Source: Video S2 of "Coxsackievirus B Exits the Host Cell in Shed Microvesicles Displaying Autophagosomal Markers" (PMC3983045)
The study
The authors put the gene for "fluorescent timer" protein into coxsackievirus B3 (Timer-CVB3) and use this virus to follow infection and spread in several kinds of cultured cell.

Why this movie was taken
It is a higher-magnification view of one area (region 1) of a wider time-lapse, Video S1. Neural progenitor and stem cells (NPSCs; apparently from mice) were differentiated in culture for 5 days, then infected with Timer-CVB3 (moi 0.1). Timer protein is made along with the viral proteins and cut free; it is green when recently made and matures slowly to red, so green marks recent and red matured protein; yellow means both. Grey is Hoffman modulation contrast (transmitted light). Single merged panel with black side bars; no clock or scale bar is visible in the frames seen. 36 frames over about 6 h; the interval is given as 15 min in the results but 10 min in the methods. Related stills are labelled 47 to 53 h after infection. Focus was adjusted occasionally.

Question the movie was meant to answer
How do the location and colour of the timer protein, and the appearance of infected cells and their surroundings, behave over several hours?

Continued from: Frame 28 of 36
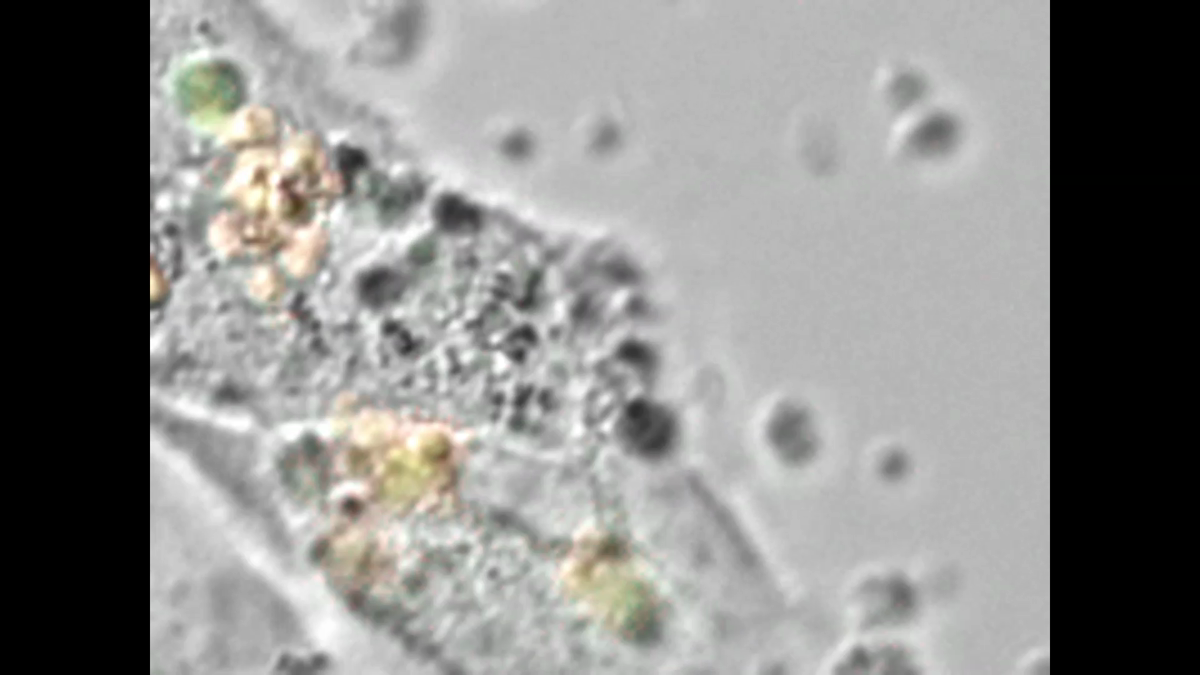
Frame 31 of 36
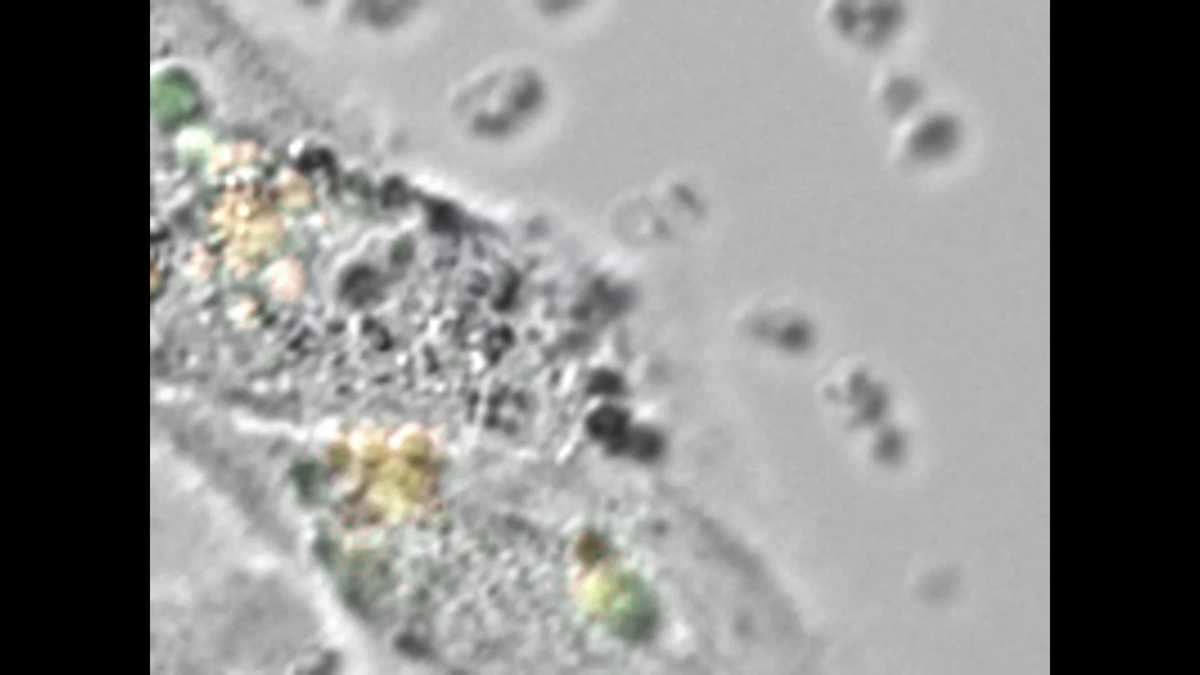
The infected cell's isolated timer body closes onto the large body across the nucleus. It moves out from beside the dark compartment to the large body's flank, and by the end the two form one two-toned oval, older on the near side and richer in recent protein on the far side. That could be fusion with incomplete mixing or simple overlap. The body that remains clearly separate is the dark, older compartment. Matured signal fades in the patch below the lower cluster, but background speckle falls too, so channel balance may explain it.

The granule-rich cell keeps remodelling its retracted corner. The compact sphere becomes angular, then resolves into two touching round bodies below a third, so it was probably a stack of vesicles, blebs or adherent particles rather than one swelling. The edge above is briefly drawn into a point and then recedes, fitting cortical contraction. More vesicular clumps pass outside, but I cannot trace any to a detaching bulge, and none carries clear timer.

This cell's upper timer cluster starts to move away from the recent-rich body at its far end, toward the border with its neighbour. A small body rich in recent protein becomes distinct beside that far-end body; fission is possible, but an overlapping neighbour moving clear is simpler.

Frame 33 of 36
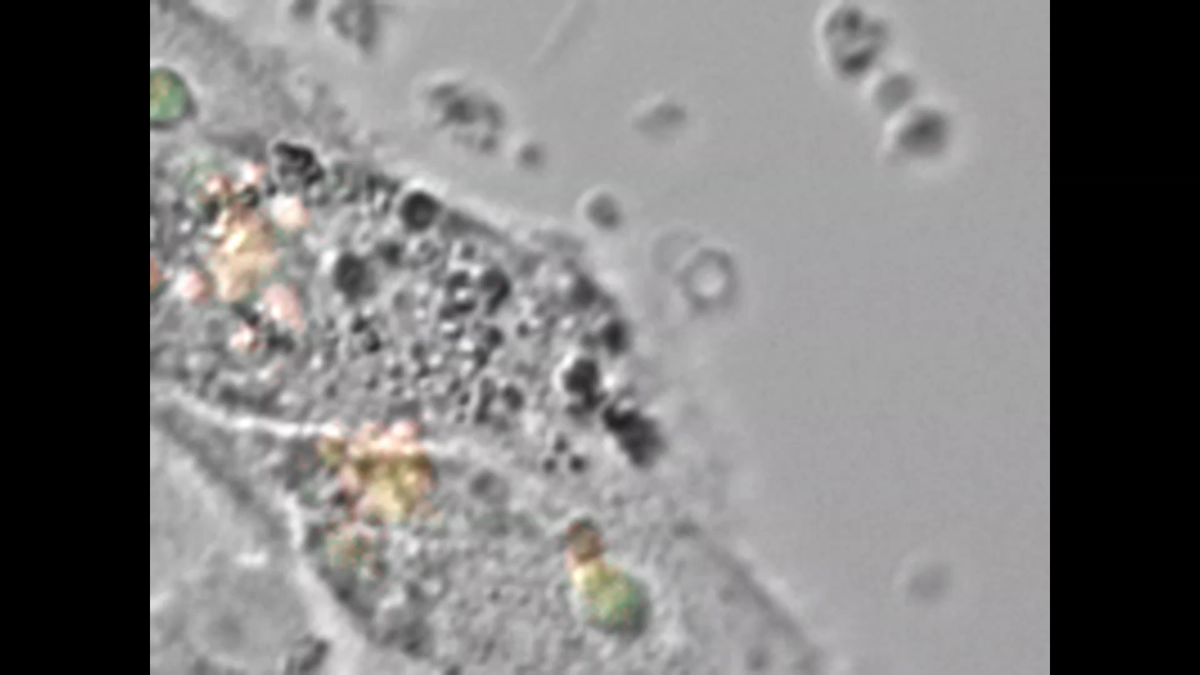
The granule-rich cell pushes its retracted corner back out into a smooth, rounded margin. A broad, pale bulge first swells past the pointed edge, then the outline evens into a convex arc, probably as pressure inflates slack membrane and cortical actin rebuilds beneath it. The three round bodies below break up into an irregular chain along this edge, supporting a loose assembly rather than one swelling. Sharper focus resolves the interior into many separate round granules, fitting vacuoles or lipid droplets in an intact cell.

The same cell carries its upper timer cluster farther toward the border with its neighbour, by about the diameter of its large ring-like granule, which barely moves. The small body rich in recent protein at the cluster's far end fades, then disappears from view; it could have fused or left the focal plane, but I see no exit. Both clusters look more matured, though changed focus and channel balance make ageing uncertain.

In the infected neighbour, the isolated body stays overlapped with the large body's near side as an older-coloured part of one oval, so complete mixing is not evident. The dark, older compartment touches it but stays separate. A ring-like particle outside carries no clear timer, and its origin cannot be traced.

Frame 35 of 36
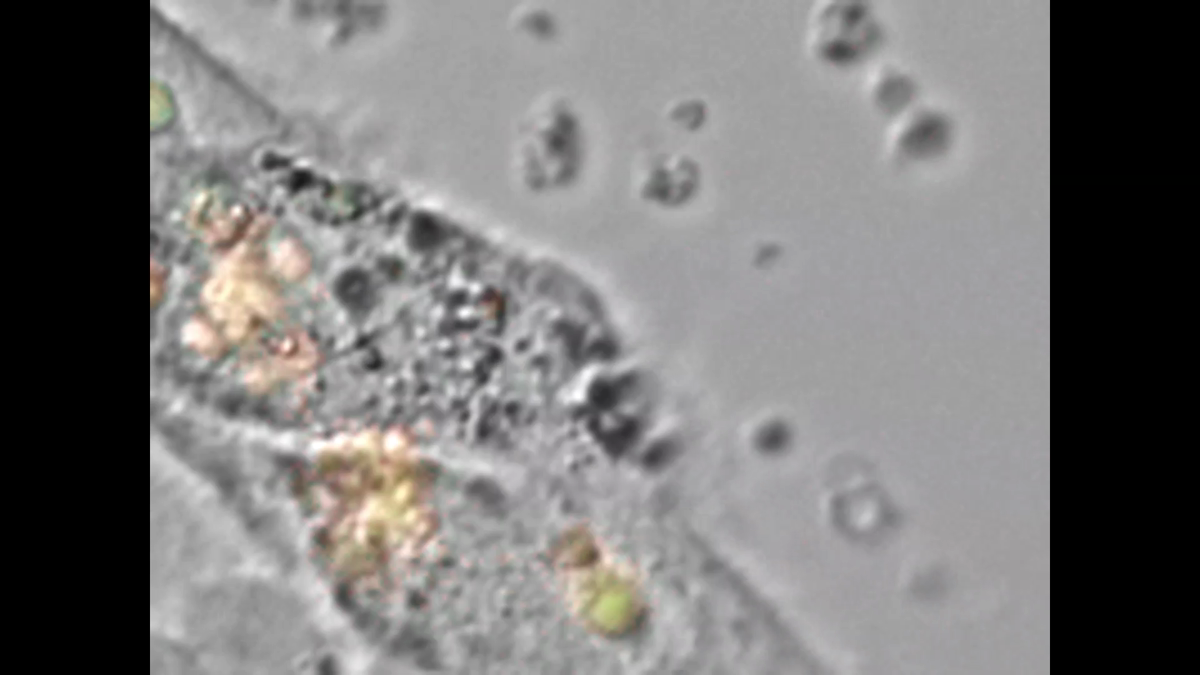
The granule-rich cell holds its rounded corner, so the push outward was more than a passing bulge. The margin stays smooth, with a pale zone largely free of granules beneath it, perhaps cortical actin excluding organelles. The irregular chain at its lower end gathers into a tighter clump with a trailing body, again behaving like a loose assembly. A dark round particle and a ring lie outside in the last frame, but neither can be traced to that clump or carries clear timer.

This cell's timer cluster continues toward the bright border, probably a cell–cell contact, that separates it from the neighbour's lower cluster, while its large ring-like granule stays nearly in place. Transport or flow of that part of the cytoplasm would explain this better than movement of the whole cell. It probably acquired its timer by infection or uptake.

Across the border, the isolated body can no longer be told apart from the large body, which becomes one rounded body with a brighter mixed-age core in the last frame. Fusion or superposition could explain this. The dark, older compartment stays separate. The lower cluster broadens abruptly at the last step, joining its lower patch. Speckle rises too, so focus and gain probably contribute. A matured spot appears on one granule, possibly timer in that compartment, but seen only once.

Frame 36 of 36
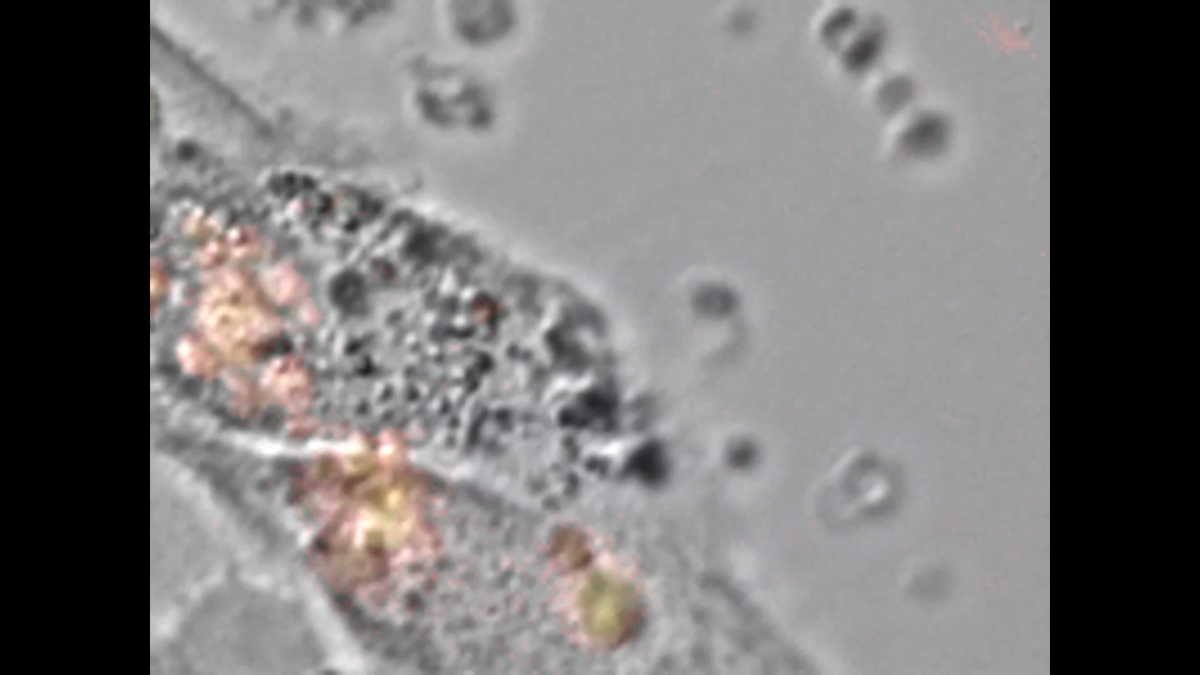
The cells end the movie still attached and spread, with timer packaged. The granule-rich cell now shows its spot of matured timer on the same granule in two successive frames, so a real timer-bearing compartment is likelier than speckle. Its cluster shifts slightly farther toward the border and now lies close to the neighbour's lower cluster, resolving into rounder bodies that look older, though the whole field gains matured signal, so channel balance may explain the colour. The cell across the bright border keeps its dark, older compartment separate from the large body, in which the isolated body remains unresolved.

At the corner, the clump splits: one part is drawn in along the margin, while the trailing body becomes a dark, compact mass just outside it, still close to the edge.

A diffuse patch of matured timer appears far out in the medium, the clearest extracellular signal in recent frames. It could be shed vesicular material or debris from a dead cell, but it is seen once, and I saw no timer body leave these cells. Release without lysis remains possible, not demonstrated here.

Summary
Infected cells translate the CVB3 polyprotein, and timer is cut free with the viral proteins. Two neighbouring differentiated NPSCs, about two days into infection, keep it in rounded, probably membrane-bound packages rather than spread through the cytosol. Times assume 10-min intervals, which fit the stated 6 h better than 15 min.

From 0 to 3.5 h, one isolated body crosses the nuclear region and settles beside a large body and its small, dark neighbour. By about 5 h it overlaps the large body as one two-toned oval, and from 5.5 h it cannot be told apart; the dark, older compartment stays separate. In the granule-rich cell, the timer cluster moves toward the border with its neighbour from 4.5 h, by about three diameters of a ring-like granule that stays nearly in place.

The balance shifts toward matured timer over the movie, mainly because recent signal falls to about a seventh; matured signal does not rise overall. The abrupt colour swings occur together in all the imaged regions of this culture, so they reflect focus or channel balance.

The granule-rich cell retracts its process by about 4 h, forms rounded bulges at 4.5–5 h, then pushes out a smooth margin by about 5.5 h. Particles accumulate outside. Neither cell visibly lyses.

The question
The movie answers partly. Location is clear: timer stays mainly in clustered vesicle-like bodies inside attached, motile cells (frames 1, 8, 22, 31, 36). Colour is less certain. The field-wide shift fits older protein with little new supply, but maturation should add matured signal, so bleaching and display probably contribute. The clusters look older than the large bodies in each frame, yet that difference opens within the first 40 min, when bright bodies are overexposed, and then stays roughly constant. Lasting differences between packages are supported; different rates of ageing are not. The cells retract and bulge yet remain spread.

The surroundings gain rounded and clumped particles, most without timer. Matured timer appears on a rounded particle just beyond the large body in frames 1–7, on one clump in frames 22–24 while its neighbours have none, and as a diffuse patch in frame 36. I saw none leave a cell, so shedding of timer or virus is plausible but not demonstrated, and virions are unlabelled. In other work, coxsackievirus B triggers release of infectious vesicles derived from autophagosomes (PMC9469980).

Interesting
1. Neighbouring packages keep different colours within the same frame. They may be separate compartments filled at different times, or differ in acidity or breakdown. Separation is fairly sure, its cause not. LC3 and lysosomal markers, pH calibration and photobleaching of one body would test this.

2. The isolated body travels to the large body, overlaps it and then cannot be resolved. Microtubule transport followed by slow fusion could explain this, as could superposition in depth. Approach is sure, fusion unproven. Faster 3D imaging with a membrane dye, and nocodazole, would discriminate. The other cell's cluster moving toward the cell–cell border could be tested for transfer by co-culture with differently labelled cells.

3. The granule-rich cell's edge bulges and recovers, while one dark body ends just outside it (frames 28–36). Blebbing may shed vesicles without killing the cell, but adherent debris fits too; confidence is low. Membrane labelling, a viability dye and myosin inhibition would test it. Neutral-lipid dye would show whether its granules are lipid droplets.

